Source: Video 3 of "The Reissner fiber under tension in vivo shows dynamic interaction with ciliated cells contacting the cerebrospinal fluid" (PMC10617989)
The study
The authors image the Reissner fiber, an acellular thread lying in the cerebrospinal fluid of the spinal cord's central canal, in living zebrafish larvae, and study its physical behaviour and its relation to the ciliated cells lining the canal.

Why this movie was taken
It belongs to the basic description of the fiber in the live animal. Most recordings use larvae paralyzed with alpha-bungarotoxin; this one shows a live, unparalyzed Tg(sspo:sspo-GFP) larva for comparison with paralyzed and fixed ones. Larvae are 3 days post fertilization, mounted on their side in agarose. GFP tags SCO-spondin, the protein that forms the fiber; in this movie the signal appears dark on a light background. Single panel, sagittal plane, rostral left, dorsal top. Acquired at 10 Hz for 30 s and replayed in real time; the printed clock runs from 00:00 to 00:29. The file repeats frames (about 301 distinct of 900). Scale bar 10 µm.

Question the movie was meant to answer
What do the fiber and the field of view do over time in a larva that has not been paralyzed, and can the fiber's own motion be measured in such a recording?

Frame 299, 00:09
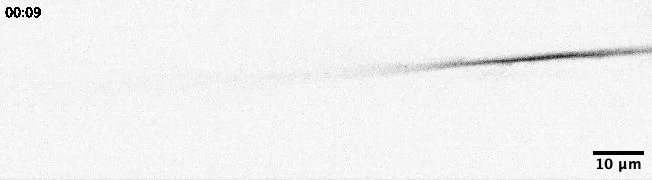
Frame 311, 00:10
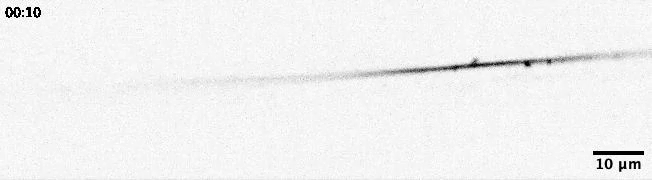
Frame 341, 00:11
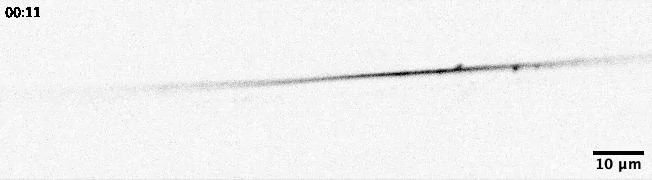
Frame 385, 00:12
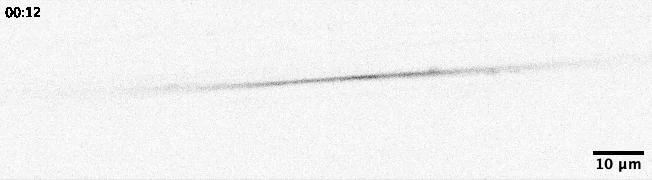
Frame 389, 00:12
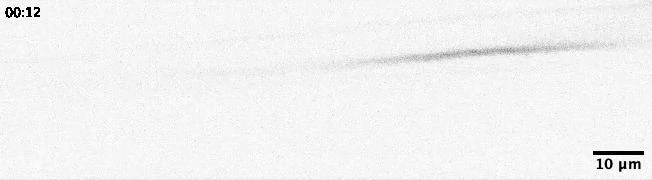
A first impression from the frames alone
The fiber shortens by roughly a tenth after each bout and re-stretches over seconds. Frames: tuft-to-neighbour spacing falls from about 11.8 to 10.3 µm after bout 1 and to about 11 µm after the others, then returns to 11.5-11.9 µm. A rough reading of the contact sheets suggests that the interval from the faint spot rostral to the tuft to the dense spot, and the interval from the dense spot to the third spot, are also shorter near 00:10. That makes leaning of the tuft alone an unlikely cause. Speck spacing hardly changes. Inference: the fiber is elastic and normally pre-stretched by at least about 10%, and movement briefly releases that tension. This would be a non-invasive strain readout, without cutting the fiber.

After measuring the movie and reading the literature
Spinal fluid thread shortens when the fish moves
In the one unparalyzed zebrafish larva filmed, the thread in its spinal canal was about 8 to 12 percent shorter and lay about 24 to 30 micrometres further tailward in the canal after each of three movements, then regained most of its length within seconds, while the surrounding tissue did not shorten to match.

This is one larva with three bouts; force, depth and a second moving animal could not be tested. The Reissner fiber is a protein thread stretched through the spinal canal. The authors state that muscle contractions prevent measuring it in this movie. The fiber, however, carries its own marks.

SEEN. With repeated frames removed, seven marks were followed. At rest their spacing is constant to about 0.5%. After 3 of 3 bouts the fiber is shorter: multi-mark scale 0.88, 0.88 and 0.91. A second method that picks no peaks gives 0.89, 0.92 and 0.90, and 0.87, 0.85 and 0.89 in a caudal window that excludes the tuft. So the tuft's leaning is not the cause, though the size of bout 2 is uncertain. After bout 3 most length returns with a time constant near one second. Recovery is uneven: the caudal window is still 3% short at the end, and after bout 1 it had not recovered when the tuft segment had.

The tissue is the main control. After bout 1, five patches over 100 µm kept their spacing to about 1% (f343-361) while the fiber was 5-6% short; after bout 2, two patches did the same. For the first moments after bouts 1 and 3 I chained the tissue through time: three ventral patches moved together after bout 3 while the fiber stretched by 7%. One neighboring patch disagrees and would allow 2.4%. The same data put the fiber about 24, 25 and 30 µm caudal of its resting place in the canal. The first reader did not report this sliding. Tilt would need about 28°, against the tissue spacing and the long in-focus stretch. Paralyzed and fixed fibers hold their length to about 0.1%.

INFERRED. A pre-stretch of 10% would explain a fiber that is short yet straight, as at f319-415. Right after bouts 1 and 3 the fiber is less straight, so slack is possible there; drag-held compression and coiling below resolution remain open. The paper's cuts imply about 5% stretch rostrally and far less elsewhere, so 10% would have to be local. Bending may drag the thread tailward and rostral tension draw it back, but no measurement here tests that.

NOVELTY. Elasticity and tension are known from PMC10617989. Reversible shortening and sliding after natural movement is not in its text passages, Figs 1-4 or the supplement I viewed, nor in eight searches. Troutwine 2020 could not be read. Deciding tests: more moving larvae, photobleached stripes, a marked canal wall and fast volumes.

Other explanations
1. Out-of-plane tilt as main cause (about 6%). Needs about 28°. Against: tissue spacing; in-focus band 179-184 px against 211 at rest, not following the scale (168 px at 0.966), on a 40X NA 0.8 spinning disk. For: the band does shorten somewhat and the in-image slope changes by up to 0.9°, so a small tilt change is real. No z-stack exists.
2. Tuft leaning (below 3% as sole cause). Tuft-free window 0.865, 0.848, 0.890. It may explain TD being 0.975 at f1-30.
3. Trunk shortening (about 4%). Three patches after bout 3 show none. One neighbor (v360-410) moved 10 px instead of 15, all in the first step; taken at face value this allows 2.4% over 205 px, against 7% in the fiber. After bout 1 the v560-620 and dorsal right patches moved 1-2 px instead of 6-7 (r 0.4-0.75), a difference of the opposite sign.
4. Slack or buckled fiber (about 15%). Not excluded right after bouts 1 and 3; contradicted at f319-415 down to optical resolution.
5. Compression held by drag from cilia or fluid, without pre-stretch (about 15%). Not separable here.
6. Tracking, blur or repeated frames (below 2%). Duplicates removed; a peak-free method agrees; controls flat.

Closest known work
Nearest opened: PMC10617989 (the source). Same: fiber elastic, under tension, shortens when tension is lost. Differs: paralyzed fish, laser cut, no strain between marks. Left as new: reversible shortening and caudal sliding after natural movement in an intact larva, n = 1. Also opened (passages): PMC8261243, review, elastic filaments and proposed bend sensing, no strain; PMC8487547, review, elastic thread with caudal progress over days; PMC7591253, embryo signalling, no such mechanics in the passages. Not opened: PMC4786674 (abstract: CSF-contacting neurons respond to bending). Troutwine 2020 and Orts-Del'Immagine 2020 were not found in two title searches and not read; Troutwine is the main risk to novelty. Eight searches gave no report of movement-induced shortening.

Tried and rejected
First tracker jumped from D to E after about f480; replaced. First tissue registration locked onto the fiber's halo and gave about +80 px; redone with rows at least 11 px away, which still failed just after bouts 1 and 3; chained registration filled that gap for ventral patches. Bout 1 exponential fit rejected. The rank correlation of displacement and scale (rho -0.87) is not used as a test, because frames are not independent. Intensity not used as proof. Claim narrowed in this revision: offsets per bout, uneven recovery and bout 2 disagreement added, probability lowered from 0.6.

